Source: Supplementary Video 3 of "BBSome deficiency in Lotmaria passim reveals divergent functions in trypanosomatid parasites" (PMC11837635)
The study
Lotmaria passim is a single-celled, flagellated parasite of the honey bee hindgut. The BBSome is a protein complex known for its part in ciliary transport. The authors disrupt the gene for one subunit, LpBBS2, with CRISPR, put the gene back on a plasmid, and compare wild-type, LpBBS2-deficient and add-back parasites.

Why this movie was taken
It is one of three motility movies, one per genotype. This one shows LpBBS2-deficient parasites carrying a plasmid that expresses LpBBS2 (the add-back line), 3 days after starting a culture at 10,000 cells/mL at 30 °C. It is a single field of many live parasites in transmitted light. No fluorescent marker is described for these movies, so the yellow and blue-grey tints are not reporters. Images were taken every second for 1 min; the file has 55 frames. No clock or scale bar is visible in the two frames checked. Individual parasites were tracked with TrackMate to measure total distance moved.

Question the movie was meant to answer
How do parasites of this add-back line move over about a minute, for comparison with the other two genotypes?

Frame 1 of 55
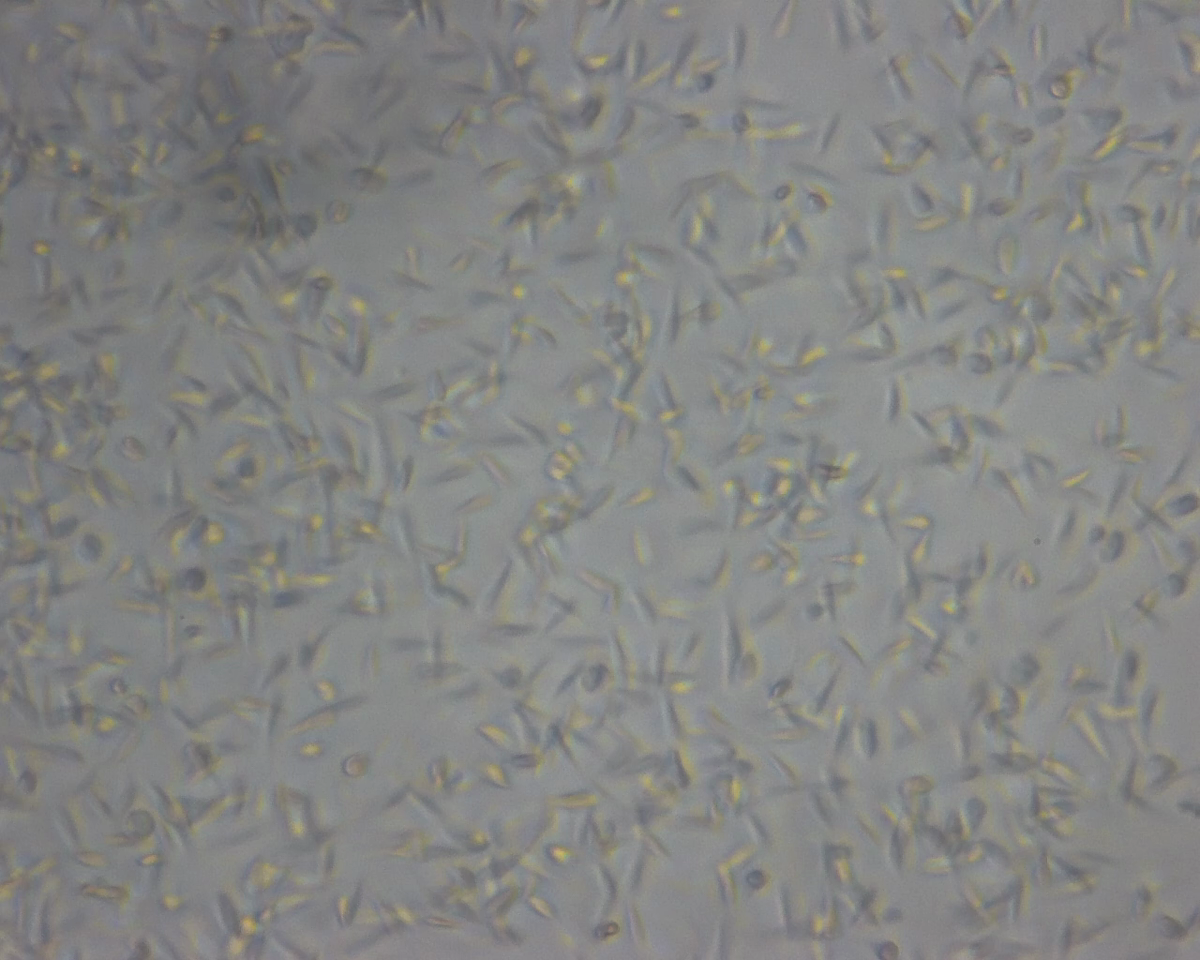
These honey bee gut parasites, *Lotmaria passim*, are crowded after three days of growth from a sparse inoculum, so the add-back line has clearly been able to divide. Most cells are slender and spindle-shaped, consistent with the promastigote form, in which related trypanosomatids carry one flagellum at the anterior end. In those relatives, dynein motors bend the flagellar axoneme, and waves running from tip to base pull the cell forward, while reversed, base-led beats help it reorient. Flagella are not resolved here, so swimming must be read from displacement of the bodies.

The BBSome does not drive the beat itself. In other ciliated cells it links membrane proteins to intraflagellar transport trains and helps control which proteins stay in the flagellum. Losing LpBBS2 could therefore alter motility indirectly, and this line asks how cells move once plasmid LpBBS2 is supplied.

The cells point in many directions, with no shared heading, and some gather in loose clusters that could be adhesion, incomplete separation after division or chance overlap at different depths. A minority look rounded: they may be dividing, stressed or spindles viewed end-on. One frame cannot show who is swimming, nor whether LpBBS2 has restored motility.

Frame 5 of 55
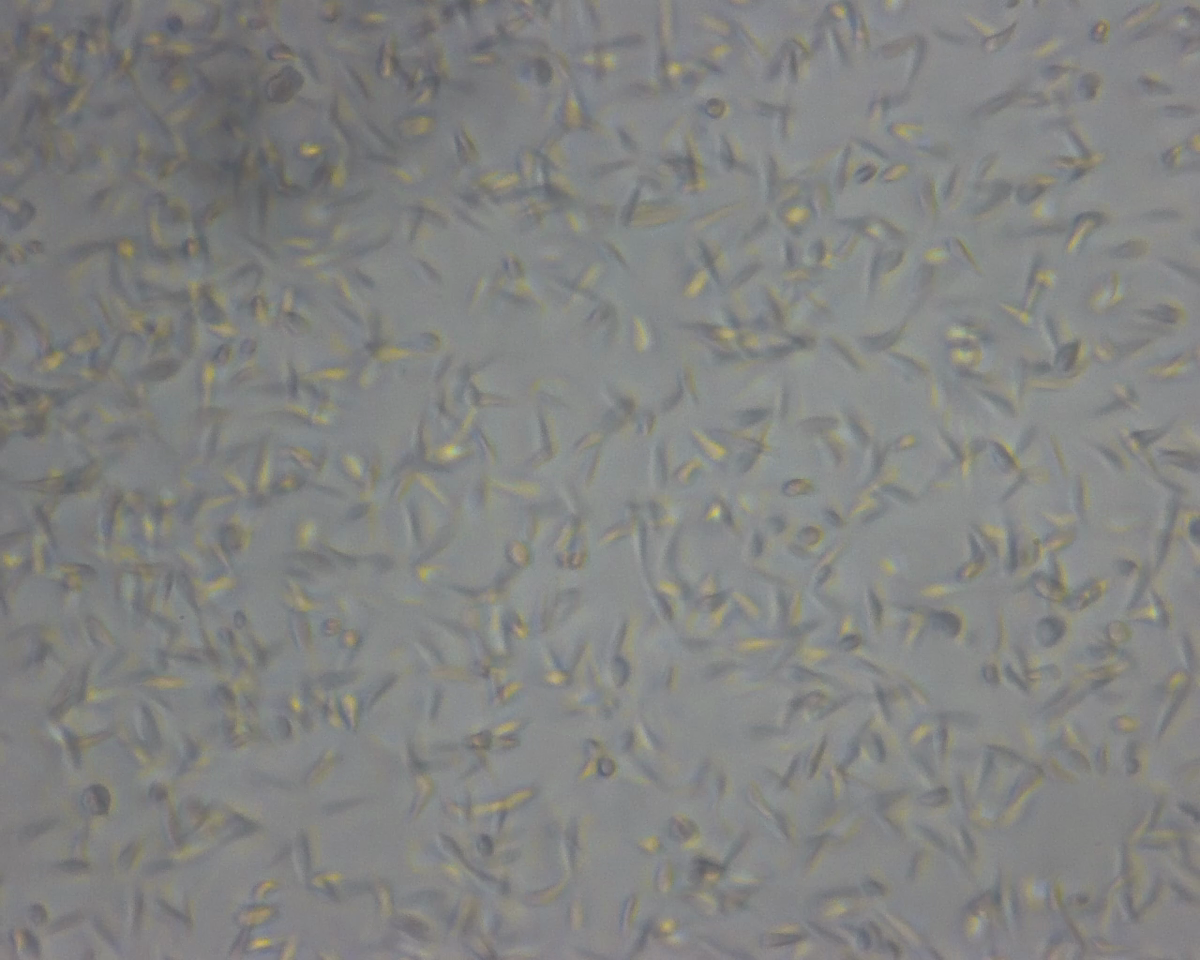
Most of these add-back parasites are swimming, and fast enough that the slender cells form a new arrangement every second; few can be matched confidently from one image to the next. Shared flow would carry neighbours together, but one large rounded cell creeps only about a spindle's length over roughly four seconds, while a bright, refractile pair drifts in a different direction. Dynein-driven flagellar beating is therefore the likely engine, with turning and movement through depth adding to the reshuffling, though the beat itself is unseen.

Most loose clusters also fail to persist, so many were probably passing cells overlapping rather than firm adhesions. The bright pair stays close together, perhaps as attached or incompletely separated cells. The large cell keeps its round outline, so it is unlikely to be a spindle seen end-on; it may be stressed or dividing.

Motility is clearly present with plasmid LpBBS2, but whether the plasmid restored it requires the other genotypes. One-second sampling probably makes the fastest swimmers hard to track.

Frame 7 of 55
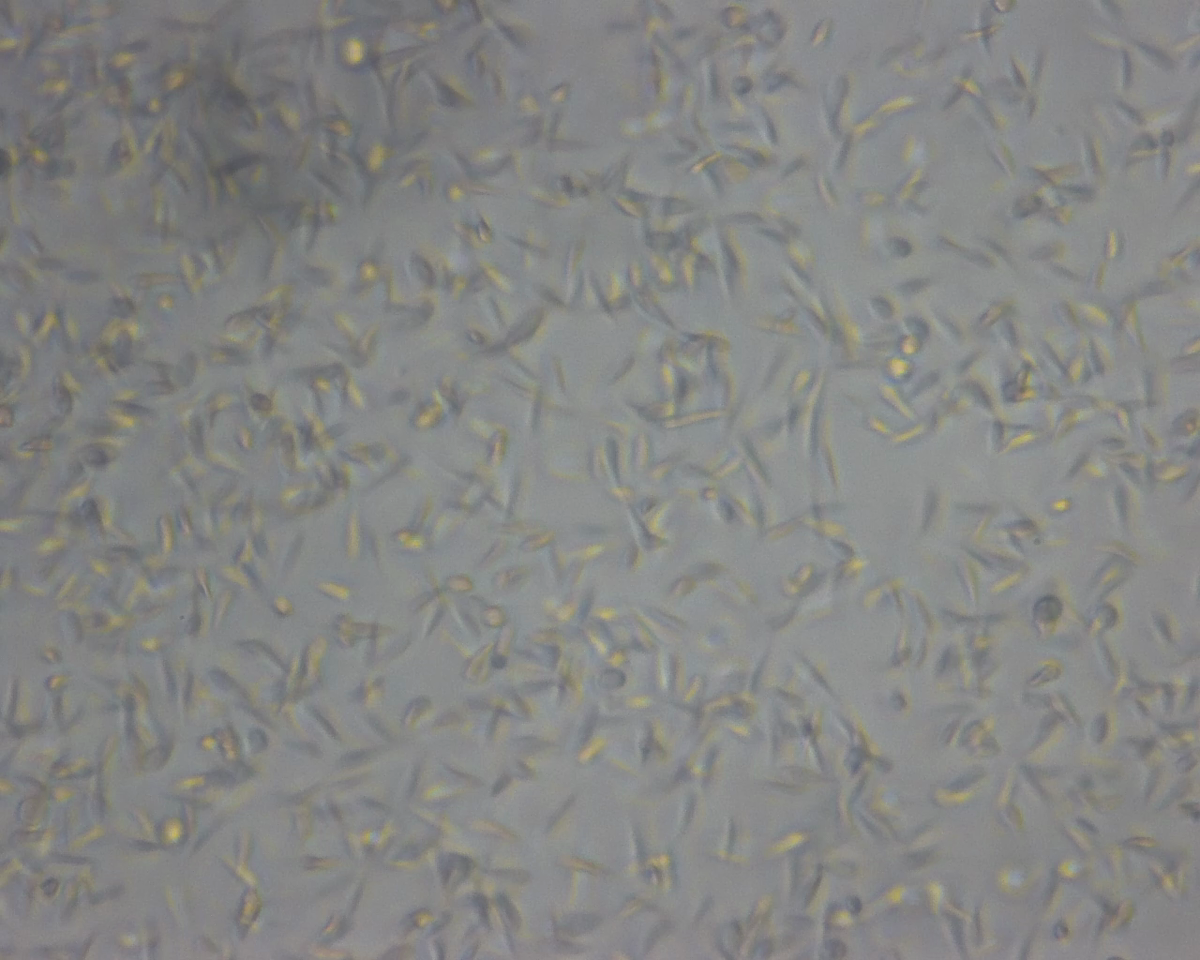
The add-back parasites keep swimming vigorously, and motion is uneven between cells. Most spindles again cannot be matched after one second, while the large round cell shifts by less than a spindle's length over two, so the reshuffling is still not bulk flow. That cell may beat its flagellum weakly, or may have settled on the glass.

The bright pair stays together but moves in a jerk: roughly a spindle's length in the first second, then much less in the next. Steady drift, as suggested earlier, therefore looks less likely. At this size, viscosity stops a cell almost as soon as thrust ends, so the change could reflect an altered flagellar beat in one partner or pushes from passing swimmers. Its changed brightness and alignment suggest it also tilted or shifted in depth.

Elsewhere, several spindles outline a box that was absent a second earlier, supporting chance crossing over stable adhesion.

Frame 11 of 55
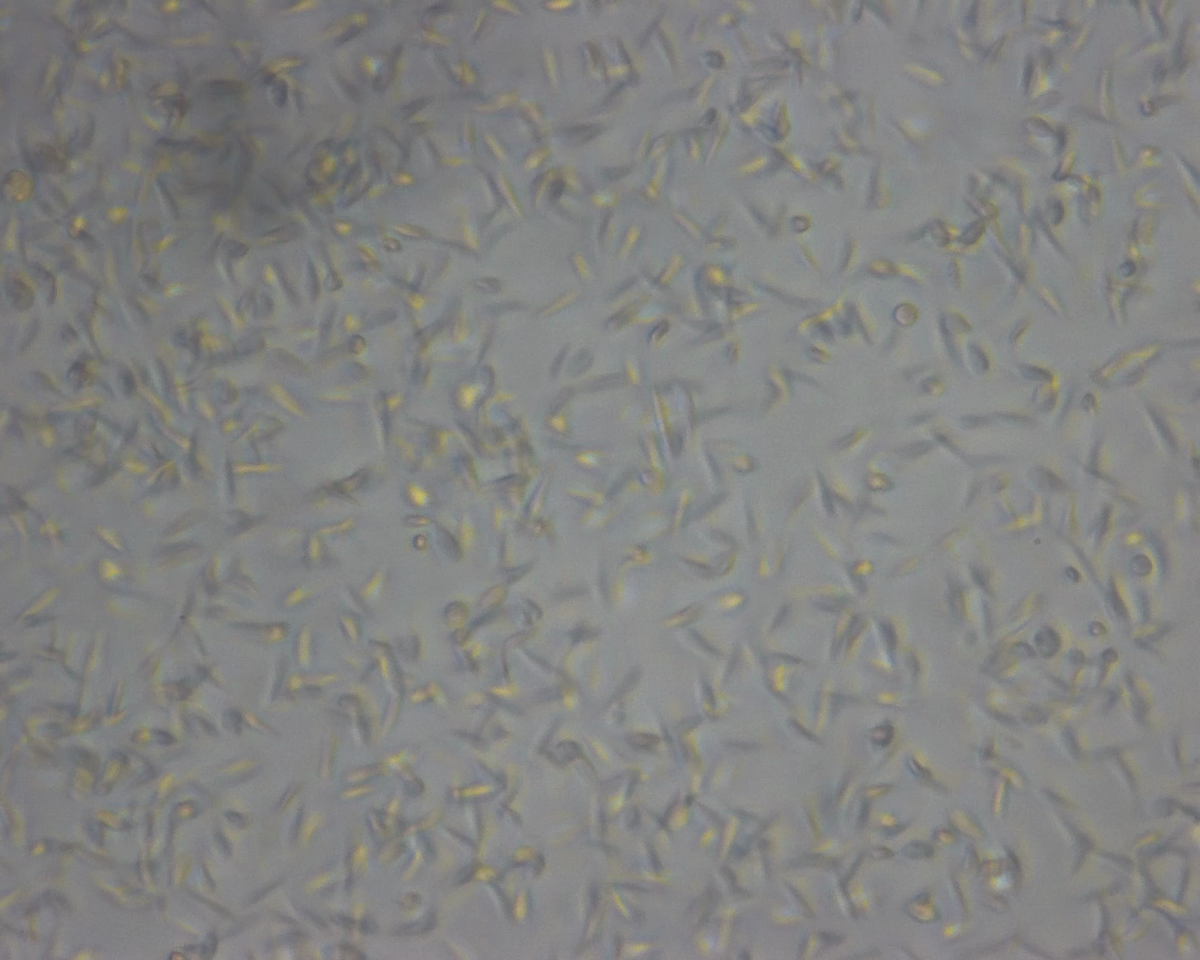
The add-back parasites sustain their swimming through these four seconds, with no visible slowing and no shared heading. Spindle positions and orientations are reshuffled at each one-second step, and small clear spaces between cells open and refill, as expected when each flagellum drives its own cell. The box of spindles has dispersed, further evidence that such groupings are mostly chance crossings.

The large round cell stays within roughly a spindle's length of its starting place, shifting to one side and then partly back. This is more like jostling by neighbours or weak, ineffective beating than directed swimming. Loose attachment to the glass also remains possible.

The bright pair changes one cell at a time. Within a second one partner turns into a ring while the other, still less than a spindle's length away, keeps its bright centre for at least another second. Bright and ring-like forms are therefore probably two focal views of the same round cells, reached by small changes in depth. After that the pair cannot be matched securely; the ring-like round cell near its site at the end is probably one partner, and firm attachment remains unproven.

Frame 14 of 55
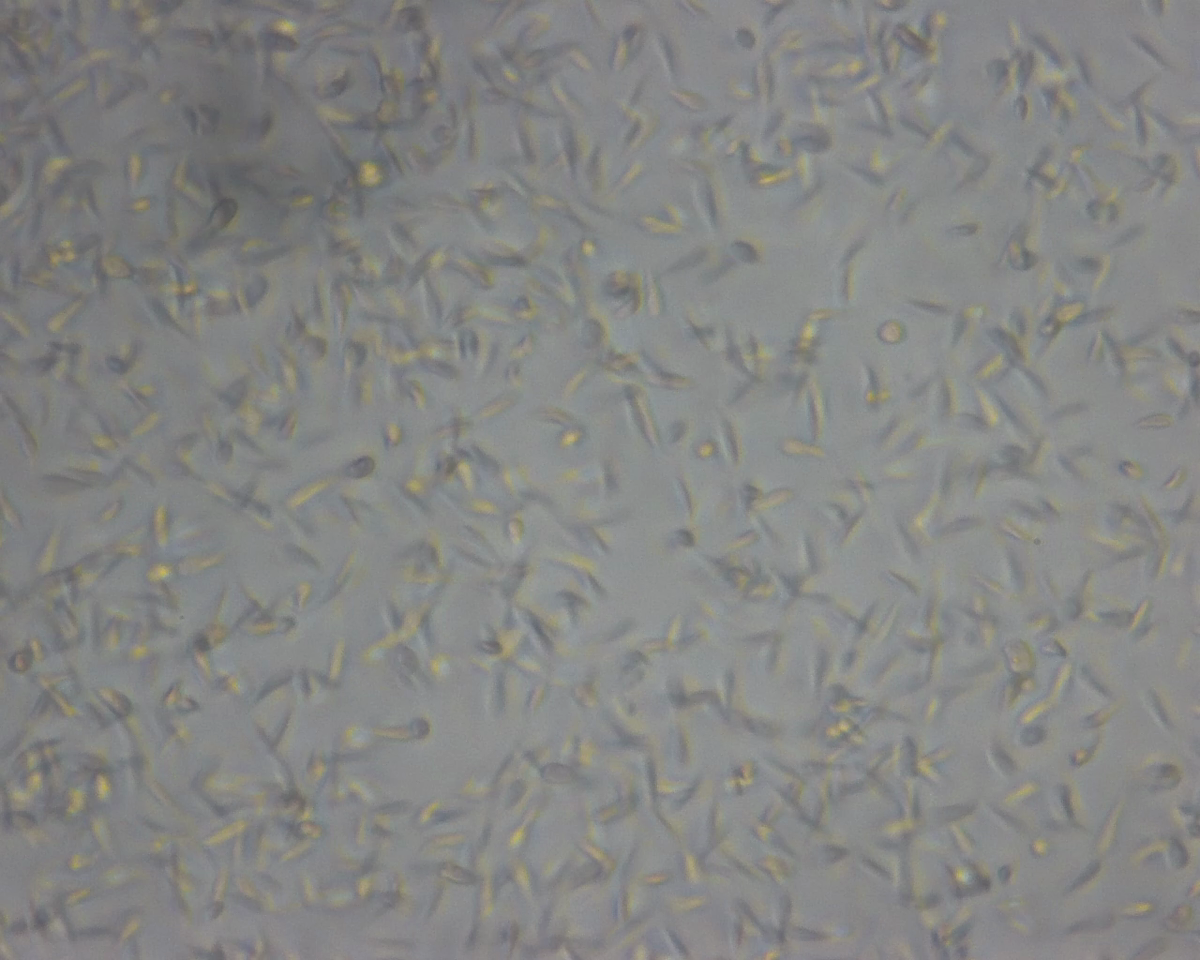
The add-back parasites are still swimming hard, and the population is splitting more clearly into motile spindles and sluggish round cells. Spindles are again rearranged at every one-second step, with clear spaces closing in one place and opening in another. By contrast, a pale, ring-like round cell can be followed throughout and moves less than a spindle's length in three seconds, in small steps. The large round cell is also still traceable: it moves about half a spindle's length one way, then doubles back in two steps of about two-thirds of a length.

In the last two seconds both cells shift in roughly the same direction, so weak local drift may contribute, but the large cell's turn does not fit a steady current. Any such flow would be far too slow to explain the spindles' reshuffling, which still points to flagellar propulsion. The round cells may have short, inactive or poorly beating flagella, perhaps through stress or a change of form, but no flagella are resolved. Two slow cells cannot show whether this reflects incomplete rescue by plasmid LpBBS2 or an ordinary feature of culture.

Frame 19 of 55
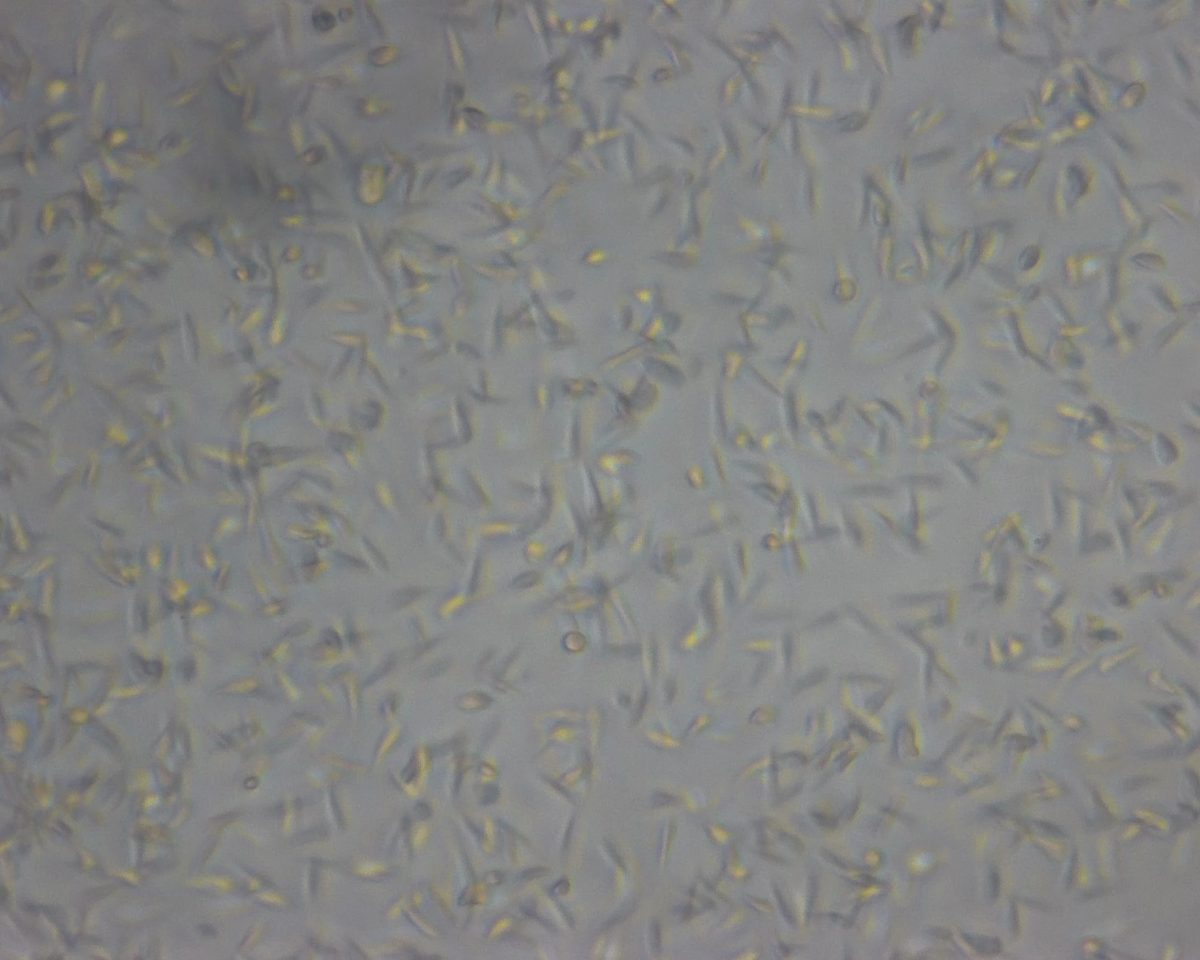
The add-back parasites keep up their vigorous swimming. Spindle positions and headings still change at every one-second step, and a star-like group and a later box of spindles each lasted no more than a second, so crowding is not visibly locking cells together.

The contrast with slow round cells also holds. The pale ring-like cell can be matched in every image and creeps nearly two spindle lengths over five seconds, in short steps that keep broadly one heading. Weak flagellar beating or slow local flow would fit that steadiness. A large, bright oval body, followed for the last two seconds, changes direction over the same period. That turn does not fit uniform drift; weak flagellar beating or pushes from swimmers are likelier. It could be a dividing cell or an attached pair, but no cleavage is visible.

Other round outlines vanish between images, so the division into motile spindles and sluggish round cells is not sharp: some may be spindles seen end-on or cells changing depth.

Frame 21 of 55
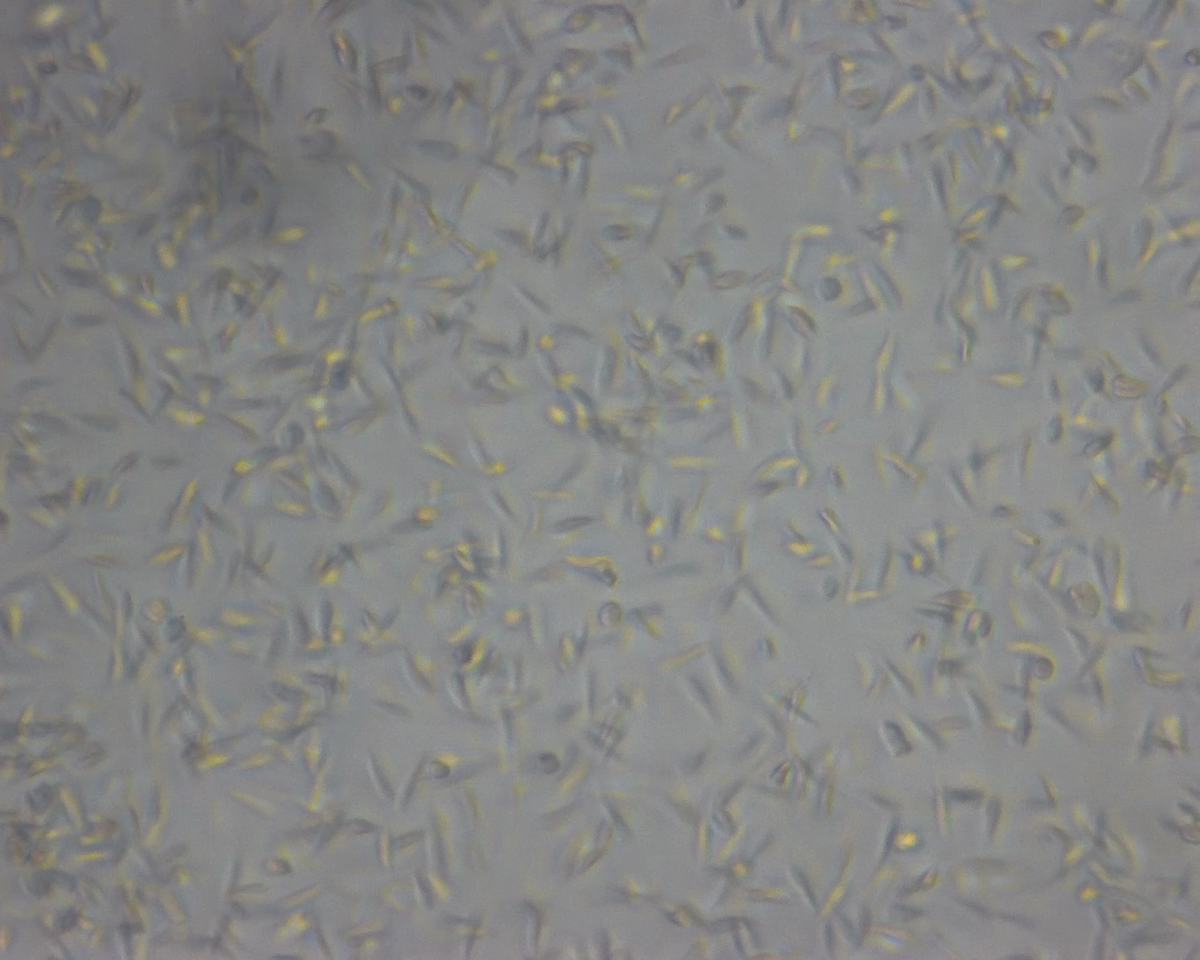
The add-back parasites continue to swim without visible slowing: almost every spindle takes a new position and heading each second, and a clear space that opens among them is crossed by cells a second later.

The round cells now separate more clearly from one another. The ring-like cell followed earlier moves less than half a spindle's length in two seconds while it turns into a dark, smooth disc, as though it is leaving the focal plane. Another round cell covers nearly a spindle's length in the same time, faster in the second step and in a different direction. Such unequal movement weakens the earlier idea that one weak drift carries them all; weak beating, pushes from swimmers or differing contact with the glass are likelier.

A short, broad body with two parallel edges also stays nearly in place. It could be two daughters still side by side after division, but no separation is seen.

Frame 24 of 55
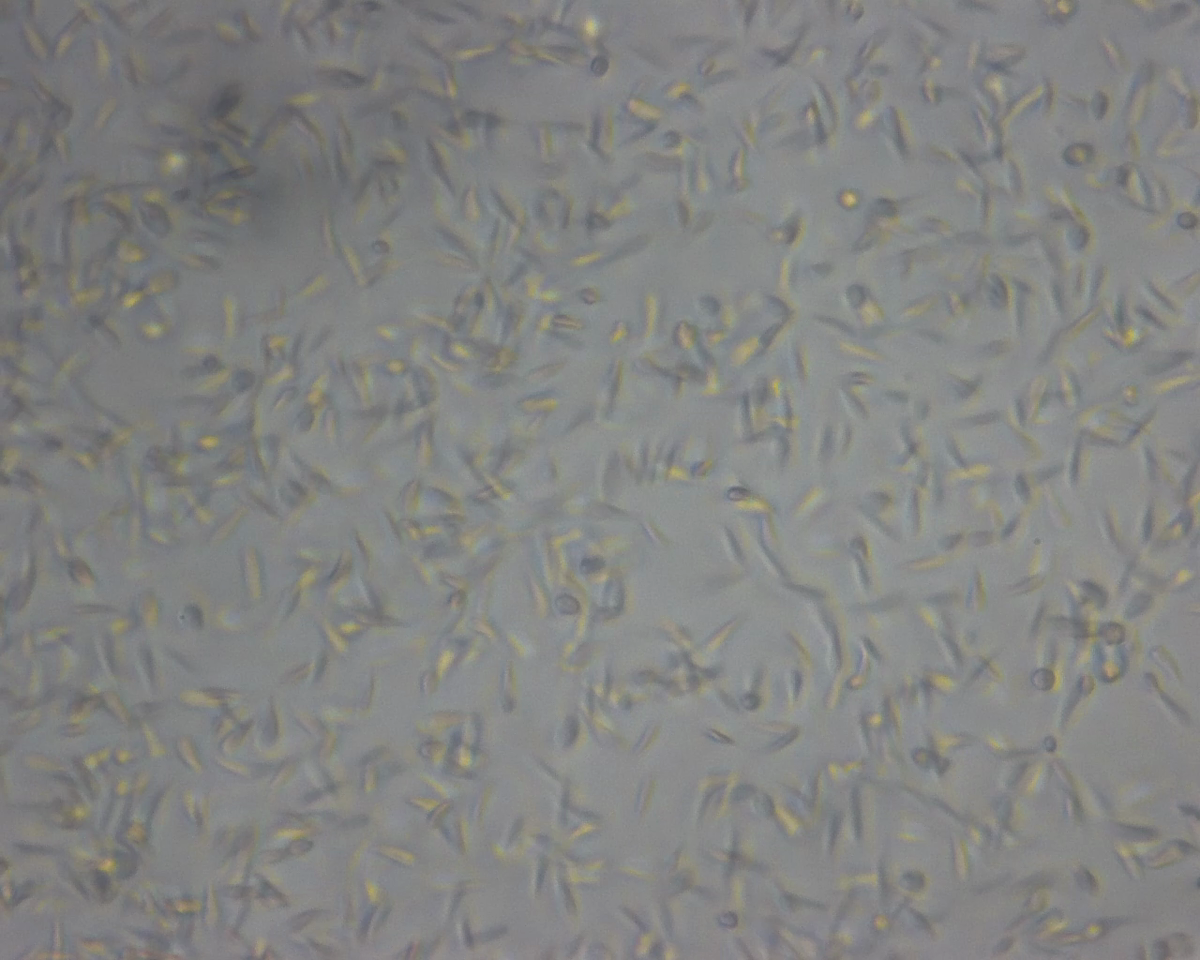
The add-back parasites are still swimming vigorously: spindles again take new positions each second, and a clear space that opens among them is refilled a second later. Several spindles line up end to end in a wavy chain at the last step, too suddenly for growth or division, so this is probably another chance alignment.

The round minority shows no common course. The formerly ring-like cell, now a dark disc, turns away from the heading it had kept and ends about three-quarters of a spindle's length off, in steps that lengthen each second. A second round cell moves about half a spindle's length, slows, then shifts slightly back. A larger, pale one stays almost still for two seconds; it then cannot be told apart from other bodies in a tight knot that forms beside it. Movements so mismatched in timing and direction further weaken shared drift. Pushes or local fluid stirring from passing swimmers fit best, though brief flagellar beats remain possible.

The double-edged body cannot be confidently found again, so its division remains unsupported.

